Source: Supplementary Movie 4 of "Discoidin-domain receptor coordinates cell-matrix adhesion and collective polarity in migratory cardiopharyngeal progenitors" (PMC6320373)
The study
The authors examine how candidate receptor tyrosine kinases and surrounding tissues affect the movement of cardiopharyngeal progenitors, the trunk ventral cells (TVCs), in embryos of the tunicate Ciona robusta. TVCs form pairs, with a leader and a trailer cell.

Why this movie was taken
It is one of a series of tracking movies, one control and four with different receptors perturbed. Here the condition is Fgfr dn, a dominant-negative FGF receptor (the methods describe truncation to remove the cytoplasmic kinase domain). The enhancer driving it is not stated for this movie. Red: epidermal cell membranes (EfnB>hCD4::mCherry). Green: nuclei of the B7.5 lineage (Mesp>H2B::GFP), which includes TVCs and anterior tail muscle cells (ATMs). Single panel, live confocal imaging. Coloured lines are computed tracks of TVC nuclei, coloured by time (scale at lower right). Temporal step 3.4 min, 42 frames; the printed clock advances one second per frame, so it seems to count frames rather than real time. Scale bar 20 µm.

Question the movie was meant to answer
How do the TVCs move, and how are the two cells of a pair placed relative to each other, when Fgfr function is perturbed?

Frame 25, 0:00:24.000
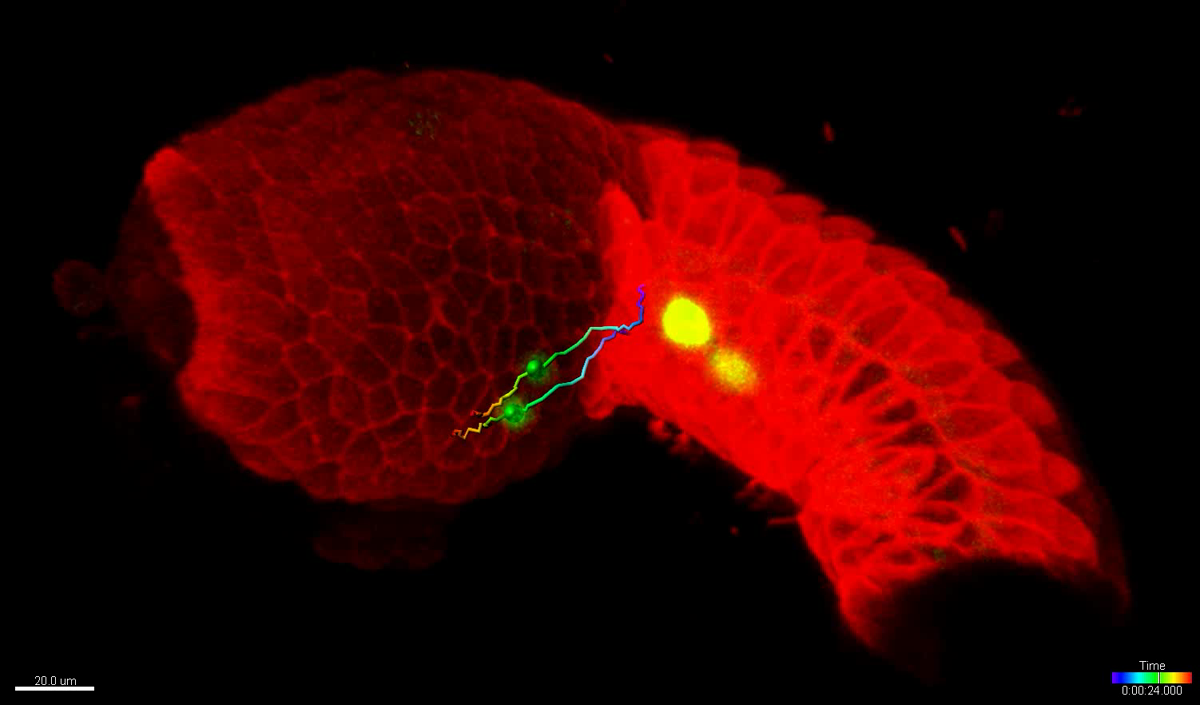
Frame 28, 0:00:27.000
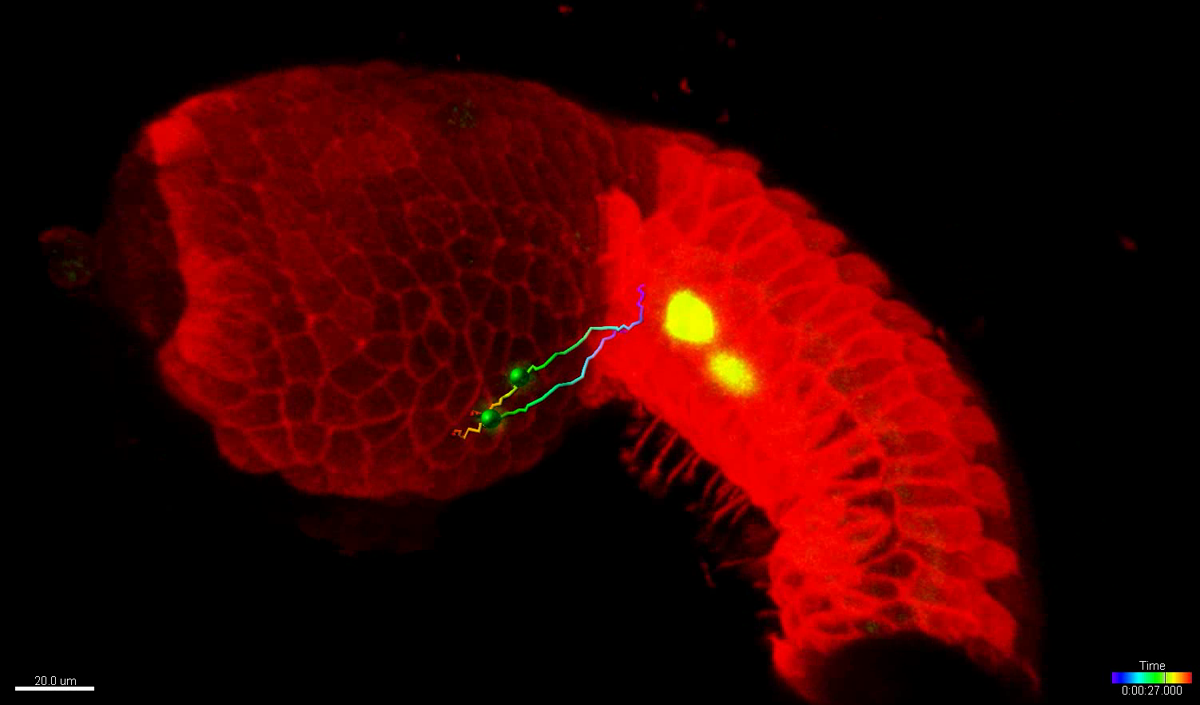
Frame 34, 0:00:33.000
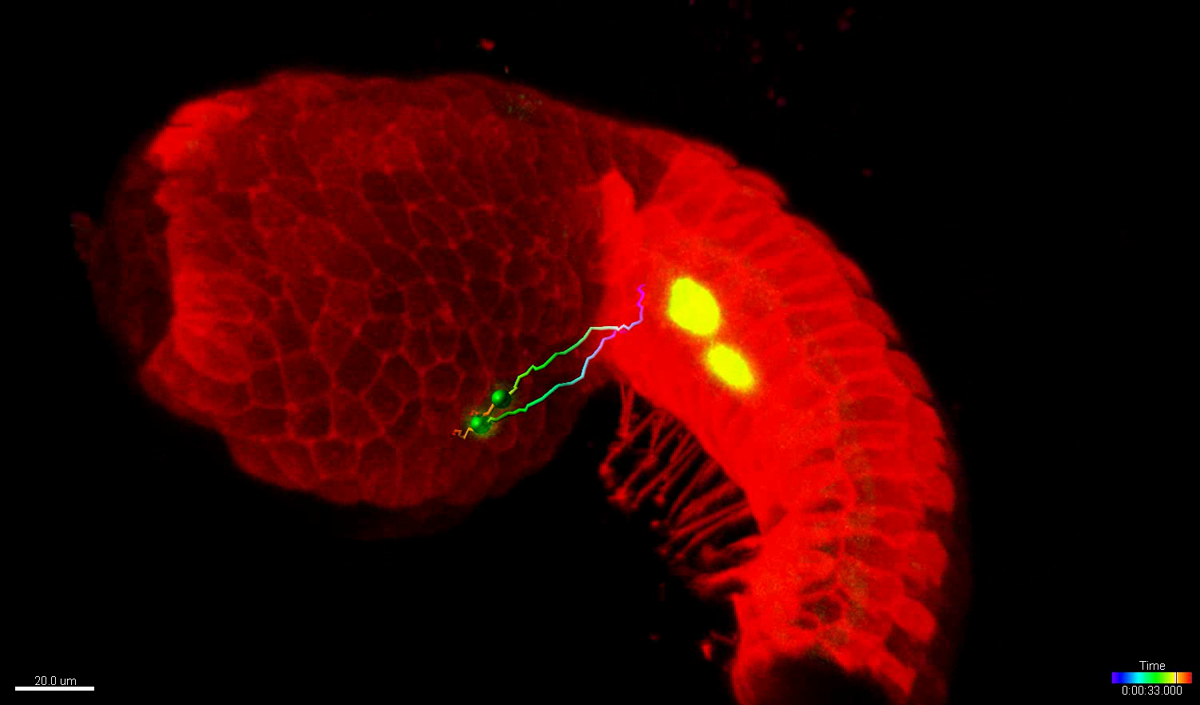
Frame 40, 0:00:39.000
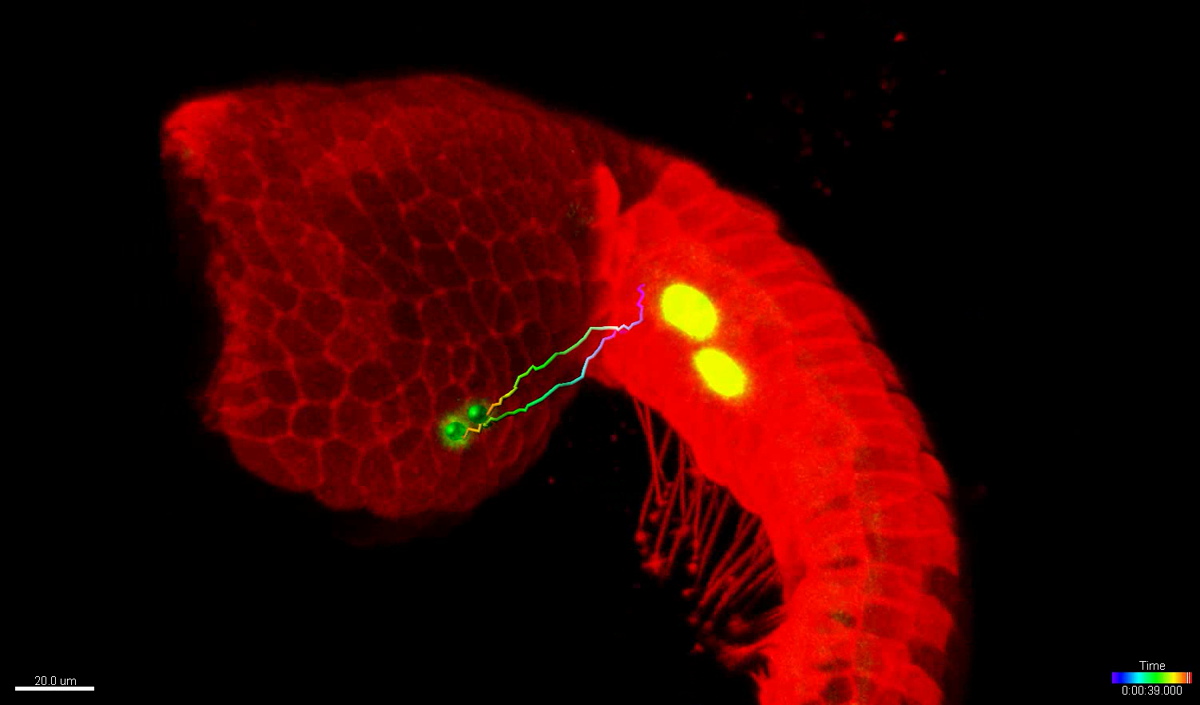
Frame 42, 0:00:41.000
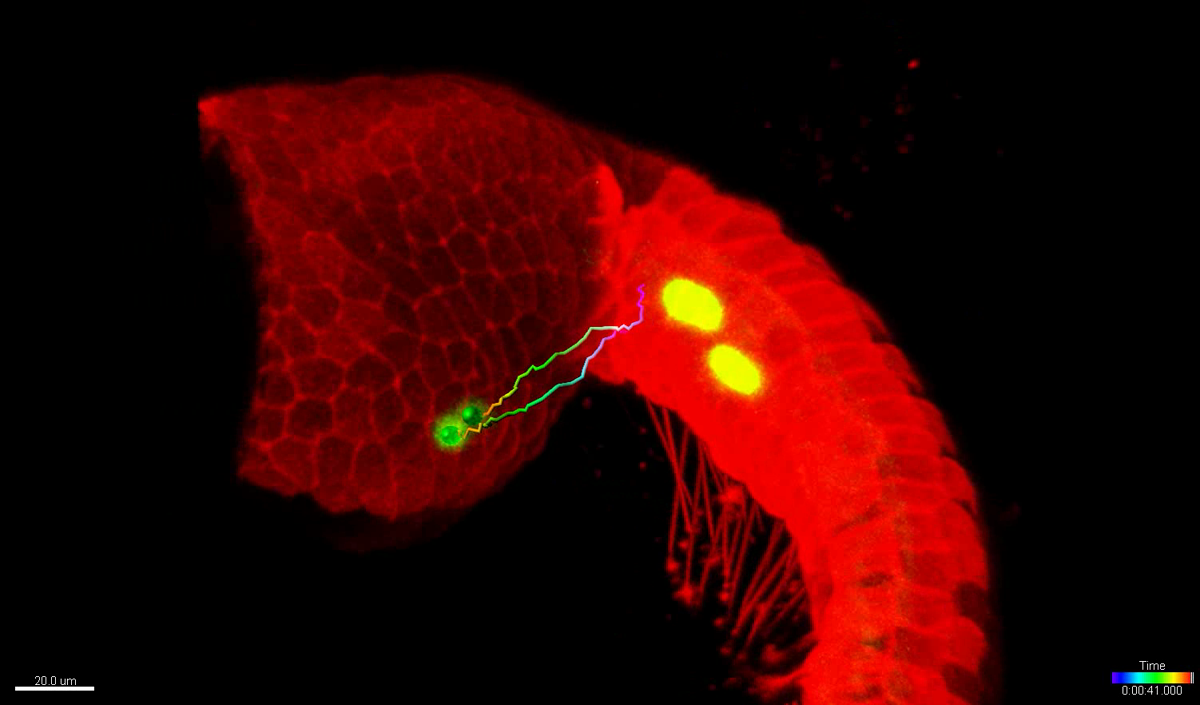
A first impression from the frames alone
Ventral tail epidermis extends long, knob-tipped membrane processes on one side only. CD4::mCherry-positive processes appear around frames 24-25 as short stubs. By the last frames they form a dense fringe of thin, knob-ended processes reaching almost 30 µm. The domed dorsal tail border bears no comparable fringe, and neither does the visible trunk surface in this embryo. My notes record similar processes in the control, so Fgfr dn is not the cause. Possible explanations are epidermal extensions into a forming tunic, early processes of ventral midline cells (in larvae this midline carries sensory neurons whose processes enter the tunic fin), surplus membrane pushed out on the compressed concave side, or tethers stuck to medium or glass. CD4 overexpression could exaggerate any of these.

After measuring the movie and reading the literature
Tail skin threads look like tethers
The fringe of knob-ended threads under this sea-squirt embryo's tail is real, and in two of the sister movies similar threads form where skin patches stay behind while the embryo moves away, so they are most likely stretched tethers to the dish rather than outgrowths.

The threads are real. In this Fgfr dn embryo the ventral tail edge is smooth at frame 20; stubs appear at frames 23-25, and by frame 42 about twenty straight, mostly knob-ended threads reach roughly 32-36 µm. No comparable fringe stands on the dorsal tail border, even at high gain. Threads occur in four of five embryos: many in the control, a few in Ddr dn and Vegfr dn, none in Egfr dn. The receptor construct is therefore not needed for them; with one embryo per condition, its effect on their number is untested.

What made them? First, what failed. In the main movie I asked whether motion chosen on loose specks predicts the knobs. Mostly it did not: the median result was near chance in seven of nine steps, and step-to-step correlations were not significant. A joint fit favoured no slip between knobs and specks over most trial slips in eight of nine steps, and both drift the same way overall, but only two steps passed 5%. This movie is compatible with tethering and does not prove it.

The sister movies carry the case. In the control, spiky patches are first visible flush with the ventral surface; the tail then leaves them, and each keeps its place relative to its neighbours while a straight thread is drawn out. Rigid matching beat a reflected control in ten of ten steps. In Ddr dn, one knob and one loose green particle stay 122-135 px apart for thirteen frames, while the knob's distance from a muscle nucleus rises from 160 to 282 px and falls back to 156; their steps correlate at 0.96. An outgrowth has no reason to reverse in step with a loose particle. In Vegfr dn one wide patch thins into a thread. So retraction-type tethers are directly supported in three embryos and extended by likeness to the fourth.

That the anchor is the glass is inference: embryos lay in sea water in glass-bottom dishes, but only projections are available. A tunic sheet would also keep knobs in formation; it is less likely because in Phallusia the tunic is first seen at stage 24 and because the loose particle moves too. CD4 may enlarge the tethers; no movie tests this.

The paper does not mention them in the passages and figures opened: Figs 1-3, Supplementary Figs 1-3. Knobbed retraction fibres are well known in migrating cells; only the setting is new. The practical lesson is that embryos may be pinned while filmed. Why the ventral side sticks most remains open.

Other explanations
Active epidermal extension: about 7%. For: ventral-biased, knobbed; the main movie's speck test did not exclude it. Against: control patches detach in formation; in Ddr dn one knob turns back together with a loose particle.
Forming tunic that lifts off with the knobs: about 9%. For: a sheet would also hold knob spacing, so a check alone does not separate it from glass. Against: the loose Ddr dn particle moves with the knob; in Phallusia tunic is first seen at stage 24, Ciona CesA rises at mid-tailbud, and this process is imaged at about stages 17-23.
Ventral sensory-neuron processes: about 1%. Ciona has about 12 ventral tail neurons; about 20 threads come from the proximal tail here.
Surplus membrane from compression as sole cause: about 2%. The strongly bent Egfr dn tail (1 embryo) has none.
Fgfr dn effect as sole cause: about 1%; the control shows threads. Whether Fgfr dn changes their number is untested (1 embryo each).
CD4 overexpression: not a rival cause of tethering but may enlarge or reveal them; untested.
Optical artefact: below 1%.

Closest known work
Nearest: PMC9786993 (opened, passages): migrating cells leave long retraction fibres with roughly 2 µm vesicles at tips or branch points; migrasomes also described in zebrafish gastrulation. Same: long thin threads with knobs left behind as cells move off. Differs: here an embryonic epithelium is pulled away by body movement; no tetraspanin marker. What is left as new is only the setting (Ciona tailbud epidermis under live imaging).
PMC10986139 (opened, passages): Phallusia tail midline drives tunic fin; tunic first seen at stage 24. Same place, later, extracellular; no such threads in the passages read.
PMC10334666 (opened, passages): Ciona CesA and GH6-1 in epidermis; timing only.
PMC10973136 (opened, passages): caudal neuron cilia network in tunic; fewer and later.
PMC3855702 (opened, passages): agarose wells for Ciona imaging; nothing about embryos sticking to glass in those passages.
PMC9950420, PMC11473597: seen in search only.
No search hit described tethers from Ciona epidermis, within openly licensed titles and abstracts.

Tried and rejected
Results against or not supporting my reading: (a) held-out speck test in the main movie: median at chance in most steps. Many near-equal speck motions exist and the knobs lie far from the specks, so a small rotation error moves the prediction; even so, the best speck-chosen motion passed the 99th percentile in only 6 of 9 steps (33, 34, 38-41). (b) Step correlations not significant. (c) Joint fit: no-slip is exceeded or equalled by 1-14% of slips in 8 steps but 71% in step 35-36, and the single best slip was often a few px off zero, up to about 9 px; only 2 of 9 steps are within 5%. (d) My earlier statement that one rigid motion 'accounts for' knobs and specks in 8 of 9 steps used the best joint fit without a null and is withdrawn to 'compatible'. (e) Without rotation the fitted slip reaches 10-17 px in most steps, so shared motion needs a rotating view. (f) Main frames 27-32 have too few knobs to exceed the reflected control clearly. (g) Egfr dn has no threads.
Also: size-ranked nucleus tracking failed in two steps and was replaced. Knob peaks include points along threads in crowded frames. Ddr dn knob positions at frames 41-42 were lost and not used. Thread growth rate not measured because the reference frame moves.

